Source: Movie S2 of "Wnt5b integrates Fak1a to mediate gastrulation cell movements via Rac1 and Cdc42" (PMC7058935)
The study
The authors reduce Fak1a, a zebrafish focal adhesion kinase, with antisense morpholinos or mutation, and examine its role in gastrulation cell movements and its relation to Wnt5b signalling.

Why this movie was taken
Movies S1 and S2 film the running front of the involuting (hypoblast) prechordal plate cells at 75-90% epiboly; Movies S3 and S4 film lateral cells. Each pair compares embryos given 5 ng of a random control morpholino (N-25) with embryos given 5 ng of the fak1a translation-blocking morpholino (tMO1). The paper does not say which movie is which; from the order, this is probably the fak1a morpholino embryo, but that is unsure. It is a single-panel, unstained, label-free DIC view of a dechorionated live embryo in agar, 63x water immersion objective. Frames were taken every 10 s for 10 min (61 frames). No clock or scale bar is visible. The white arrow at top right is unlabelled; it probably marks anterior.

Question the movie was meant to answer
How do prechordal plate cells move and form protrusions in this embryo, and does this depend on Fak1a?

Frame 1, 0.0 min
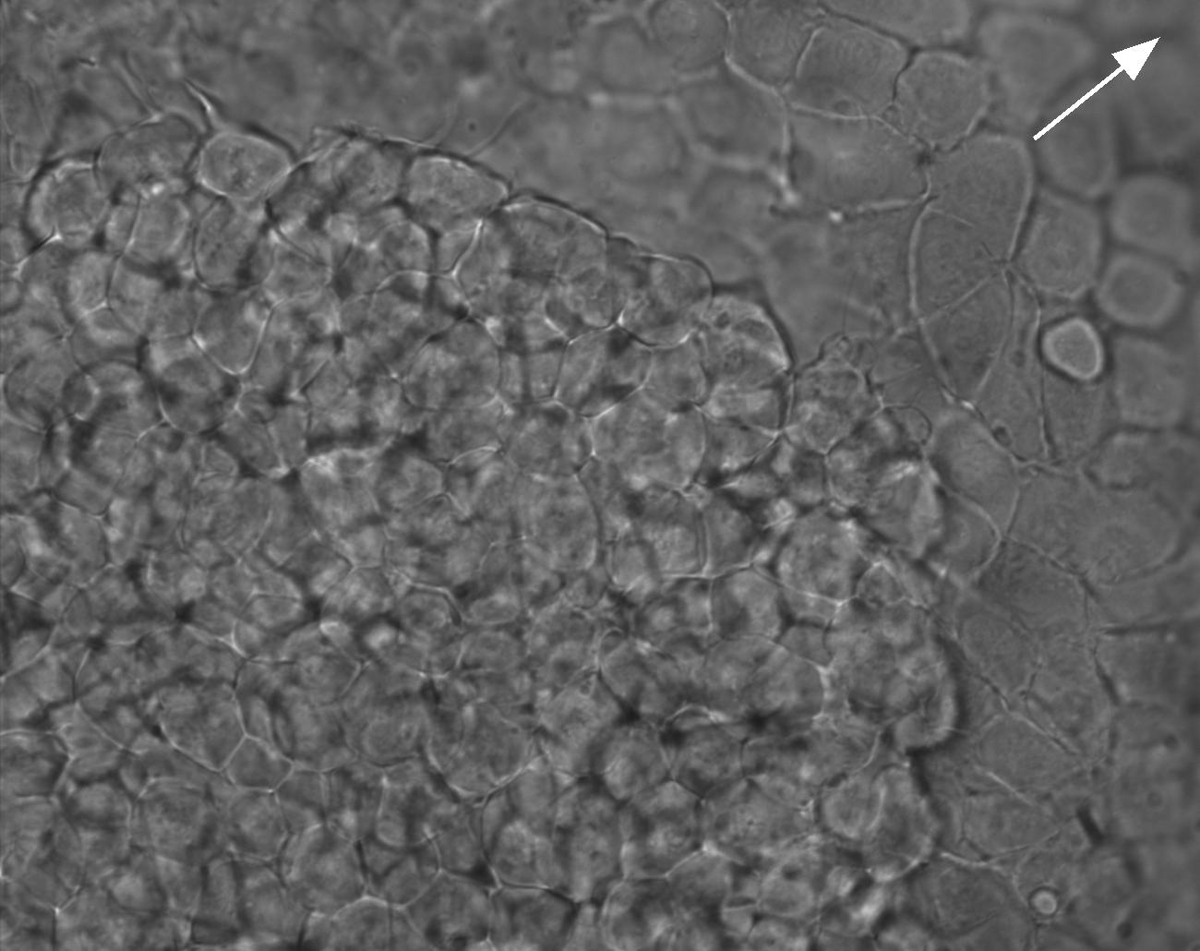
The prechordal plate is a cohesive group of mesendoderm cells that has involuted and, from other zebrafish work, normally crawls toward the animal pole between the yolk cell and the overlying epiblast, leading the anterior axis. Its cells hold together through E-cadherin while actin-driven lamellipodia and filopodia, along with pressure-driven blebs, probe ahead. Focal adhesion kinase acts where integrins grip matrix: it helps adhesions turn over and signals to the Rho-family GTPases that shape actin, so losing Fak1a could leave cells able to protrude but poor at turning protrusions into traction. Wnt5b signalling also tunes polarity and movement here. This is probably the fak1a morphant, which the frame alone cannot confirm.

At the start, the cells form a dense, multilayered mass of mostly rounded to polygonal cells with tight contacts, so cohesion is intact. Much of the front is smooth and arched, with few broad protrusions, though thin processes extend from some edge cells at one flank and a rounded, possibly bleb-like lobe bulges from the front farther along. The larger, flatter cells ahead are probably enveloping-layer or epiblast cells. Whether the front advances, and whether its protrusions last and point forward, needs the coming frames.

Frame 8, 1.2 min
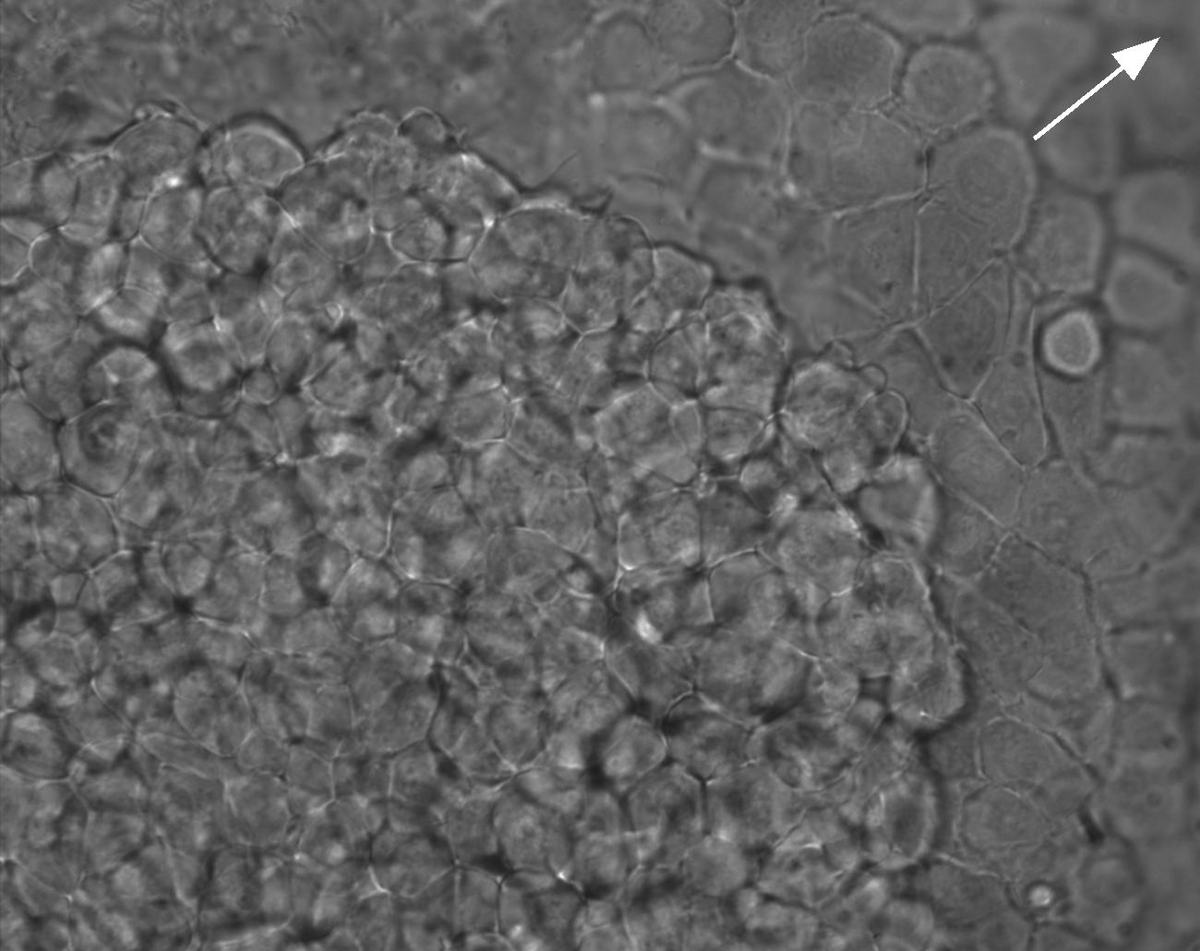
The whole prechordal plate is already advancing as a connected sheet, broadly along the arrow. Cells deep in the tissue shift together by about a seventh of a cell diameter in this 1.2 min, while the large flat cells ahead move only a few per cent of one. The margin follows unevenly: the flank below the arrow's axis gains little, the middle and opposite flank more.

The edge cell near the arrow's axis blebs vigorously. A round lobe stands on its forward side at about 0.2 min, and by 0.5 min a smooth dome spans that whole side. Within another 10-20 s the dome has filled and sunk back, and small round lobes replace it by 1.2 min. Such fast, smooth, shifting lobes fit pressure-driven blebs, although DIC cannot show when actin refills them. Fine hair-like processes persist beside the front but shorten at the opposite flank; no broad, lasting lamellipodium appears.

The edge cells keep their contacts. Outlines inside the tissue change quickly, partly through focus, but the shared drift points to collective migration rather than small local adjustments. Weak traction is therefore not evident, though one minute without a control cannot rule it out.

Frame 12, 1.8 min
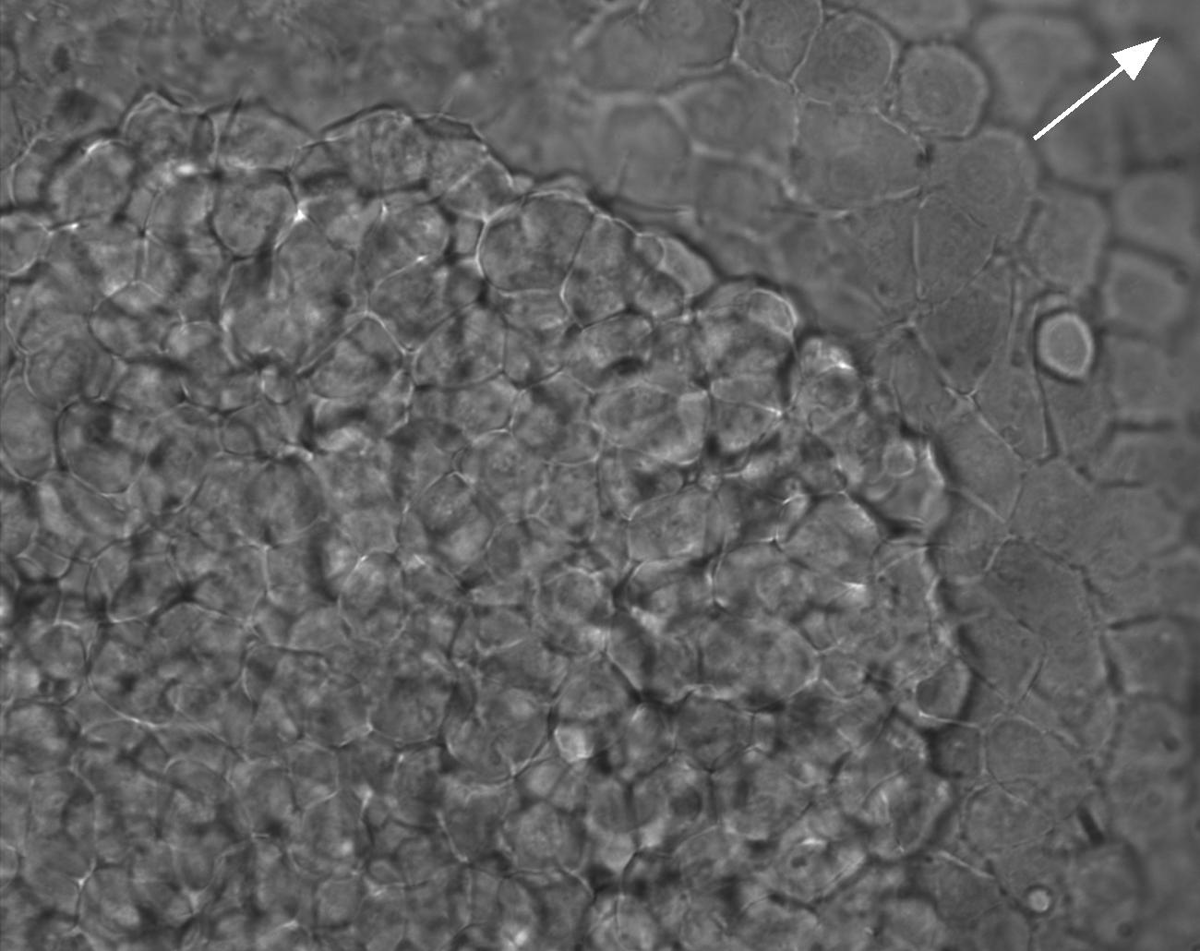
The leading cells are cycling through short-lived lobes, which fits blebbing better than sustained crawling by the membrane edge. On the cell near the arrow's axis, small round lobes enlarge within about 10 s, turn angular and merge into the margin over the next 20 s or so. This is the order expected if pressure lifts membrane off the cortex and actin then reassembles beneath it, though DIC cannot show the actin, and a focus shift may hide part of the retraction.

As those lobes disappear, neighbouring edge cells gain broad, smooth, clear caps facing outward, mostly forward, and another small round lobe appears farther along. Protrusion is therefore staggered between cells. Fine processes also persist beside the front.

Meanwhile the cells behind keep moving together along the arrow, by about a tenth of a cell diameter in 40 s, past flat cells that hardly move. The lobes come and go several times faster than the tissue travels, so an individual bleb's fate says little about progress. Normal prechordal plate leading cells also bleb [PMC2994655], so blebbing does not identify a Fak1a defect.

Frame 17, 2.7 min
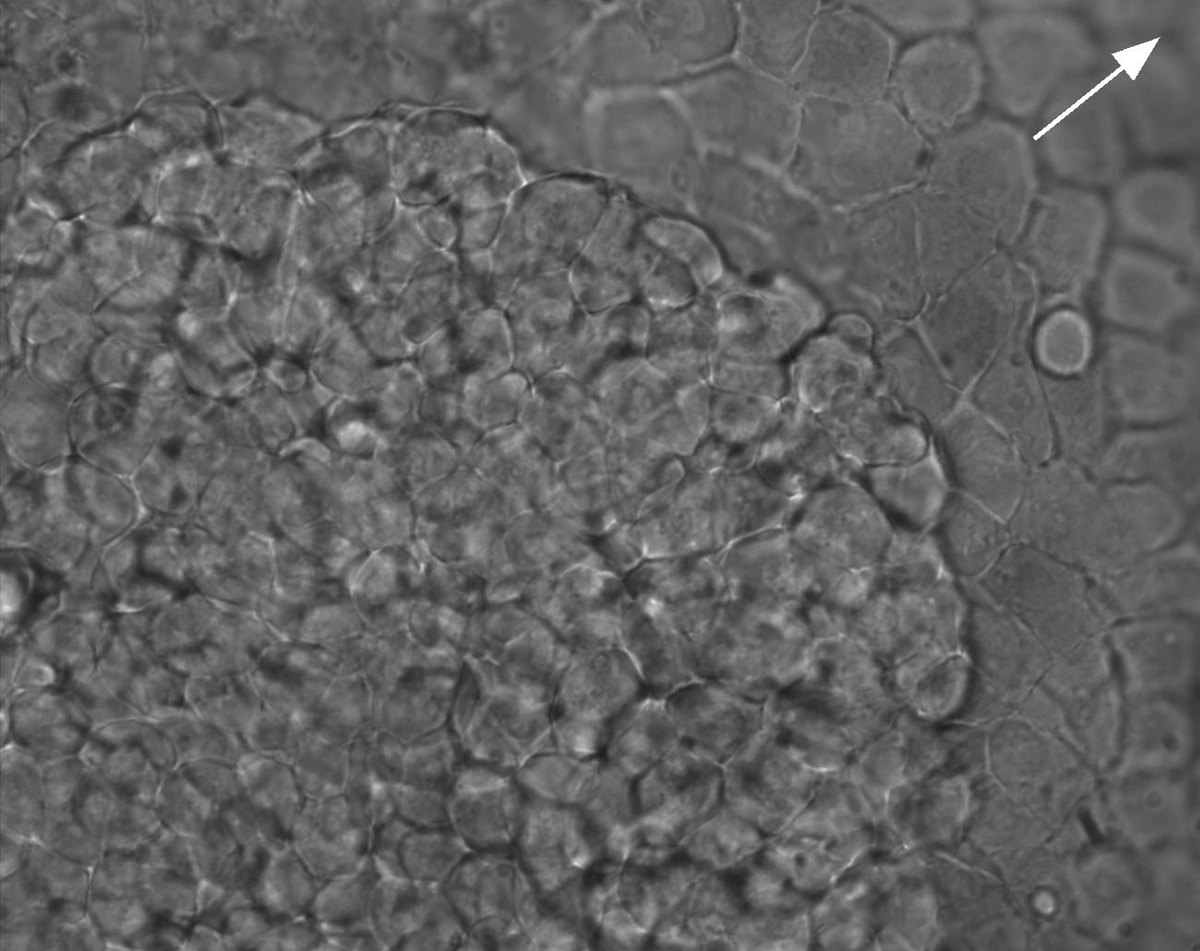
The prechordal plate is making steady forward progress as a connected tissue while its edge cells keep swapping protrusions. Cells behind the front, including large ones near the middle, move by roughly an eighth of a cell diameter in this 50 s, close to the pace of the deeper tissue and well ahead of the flat cells. The middle margin gains more, perhaps a quarter of a diameter, because new protrusions add to the movement of cell bodies.

The small round lobe seen earlier on the forward flank is no longer distinct, and its region now ends in smooth, angular, clear caps. On the neighbouring stretch, the cell with a broad smooth cap becomes irregular at its margin, and a new round lobe pops out beside it within about 10 s. That speed favours a pressure-driven bleb. One clear cap nearer the middle is still present or has re-formed, so not every protrusion is fleeting.

Body movement accompanying the lobes means that something gives the tissue traction, whether edge protrusions, cells deeper in the plate, or both. This does not reveal the Fak1a level.

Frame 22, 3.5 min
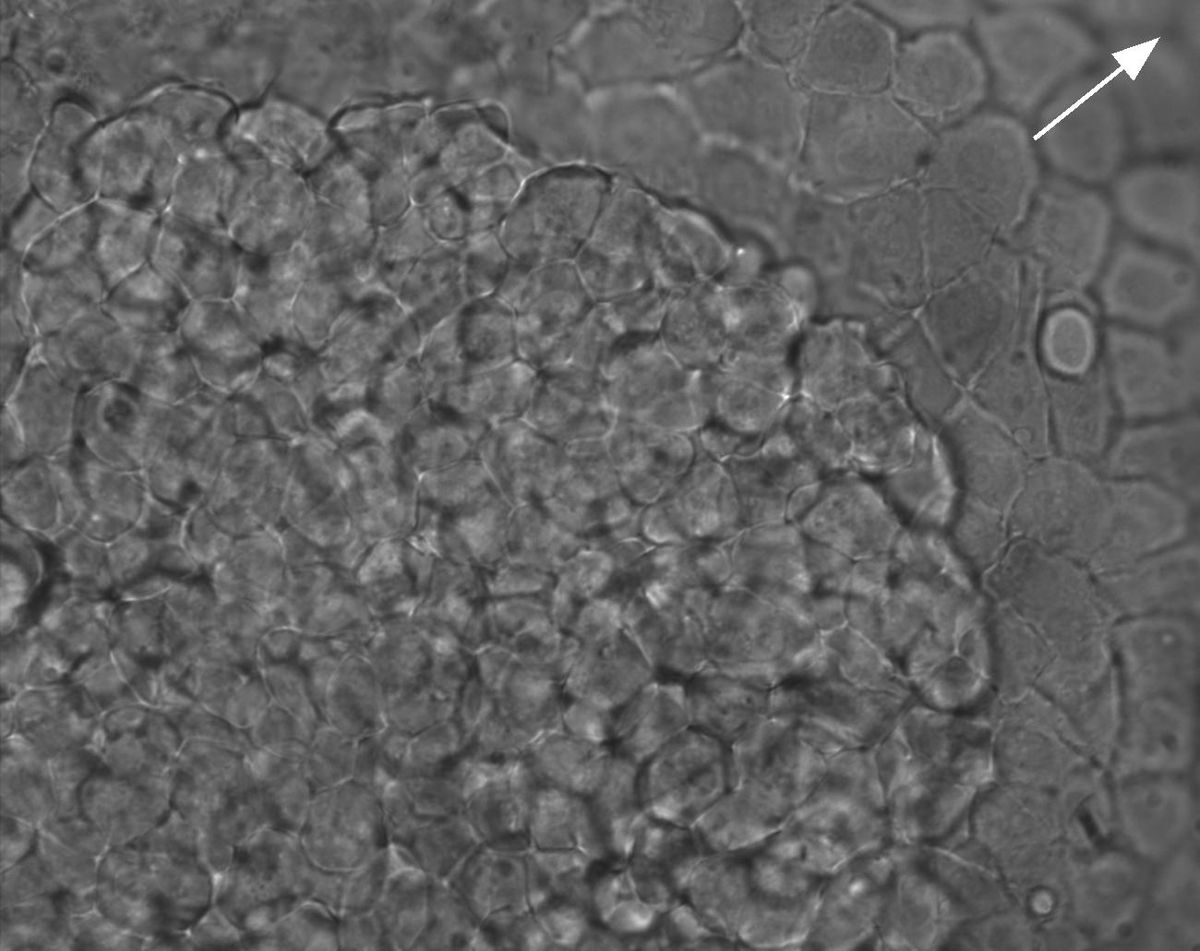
The prechordal plate keeps advancing along the arrow as one attached tissue, by about an eighth of a cell diameter in its interior, while the lower flank also spreads sideways. There, an edge cell body moves outward by about a quarter to a third of a diameter, roughly perpendicular to the margin, so this is more than membrane bulging. The flat cells ahead barely move, and the central margin gains little net ground.

The edge cell near the arrow's axis changes protrusion type quickly. Its small round lobe swells into a broad clear dome by 2.8 min, the dome's leading corner is drawn into a point about 10 s later, and by 3.2 min the point has withdrawn and the margin is angular. This fits a bleb remodelled by new cortex or pulled at its tip, though DIC shows neither. Beside it, nearer the middle, a clear rounded cap swells and fades within 10-20 s, then smaller lobes appear, consistent with repeated blebbing. A cell farther along keeps its clear cap throughout about 50 s, possibly because actin or adhesion stabilises it.

Inside, outlines change quickly, but a drifting focal plane could mimic neighbour exchange.

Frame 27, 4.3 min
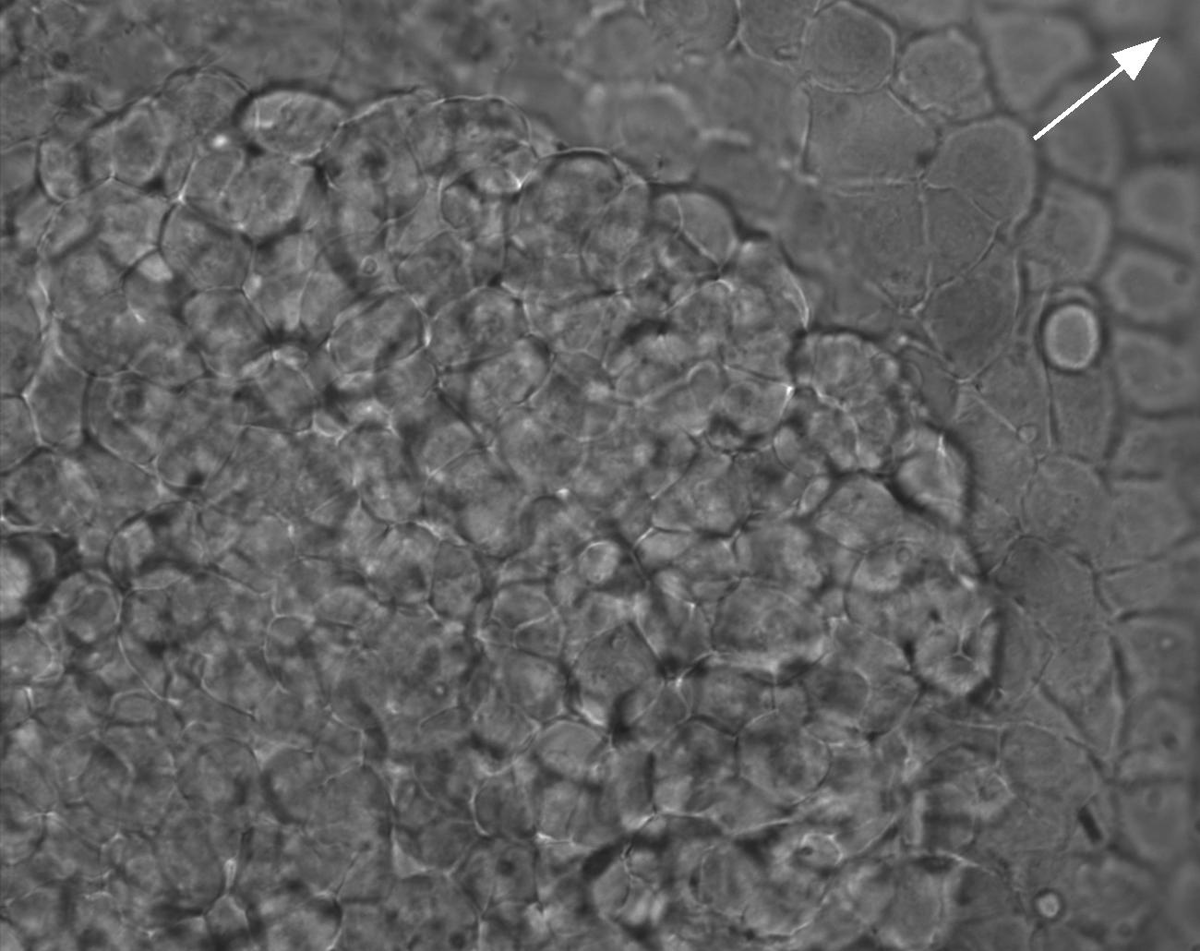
The central part of the front is turning protrusion into local advance. One of the small round lobes there bulges forward within about 10 s, then becomes squarer and broadens over the next 20 s. Instead of retracting, it joins the neighbouring edge into a continuous margin about a third to half a cell diameter farther out, filling the dip beside it. This fits a bleb stabilised as actin rebuilds beneath it, perhaps aided by adhesion, although DIC shows neither. The edge cell near the arrow's axis meanwhile spreads a clear, pointed lip over the flat cells, about half a diameter long at 3.8-4.0 min, which shrinks to thin strands by 4.3 min: reach without retention.

The deeper tissue advances with the front rather than lagging. A large cell behind the lower flank moves along the arrow by about an eighth of its width in 50 s, matching the surrounding interior, while the flat cells move only a few per cent. The clear-capped cell on that flank edges forward slightly and keeps its cap, now for well over a minute.

Edge cells remain attached. Sharper outlines inside the tissue probably reflect refocusing, not rounding.

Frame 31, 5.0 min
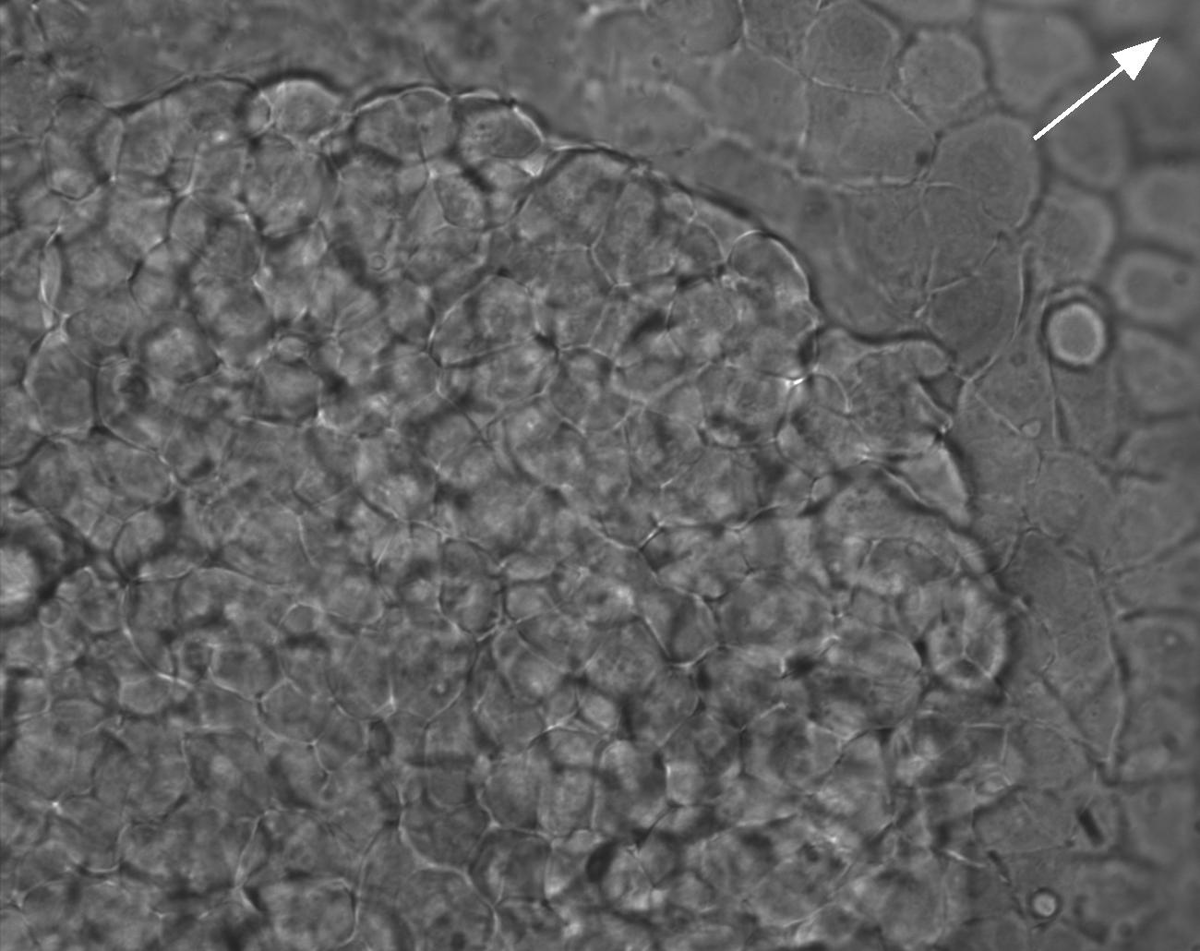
The edge cell just below the arrow's axis sends out another directed extension, now more finger-like. Its outer corner sharpens and over about 20 s draws out into a process, first thin and then blunt and clear, reaching roughly half a cell diameter over the flat cells. Its tapering growth, slower than the pop-out blebs, suggests actin-driven extension, perhaps following a bleb, but DIC cannot show actin. The same cell pointed forward briefly at 3.0 and 3.8-4.0 min, so it repeatedly probes in this direction. The cell body does not yet fill the space under the process, so reach precedes occupation here.

The clear-capped neighbour keeps its protrusion but becomes pointed and triangular, as if under tension or adhering at its tip. Nearer the middle, dips between rounded caps give way to a smooth, continuous margin.

Behind them the tissue continues its shared drift along the arrow, by about a tenth of a cell diameter in 40 s, and the flat cells follow at less than half that. Interior outlines change together, so a focal shift may explain much of the apparent rearrangement. These protrusion shapes do not reveal the Fak1a level.

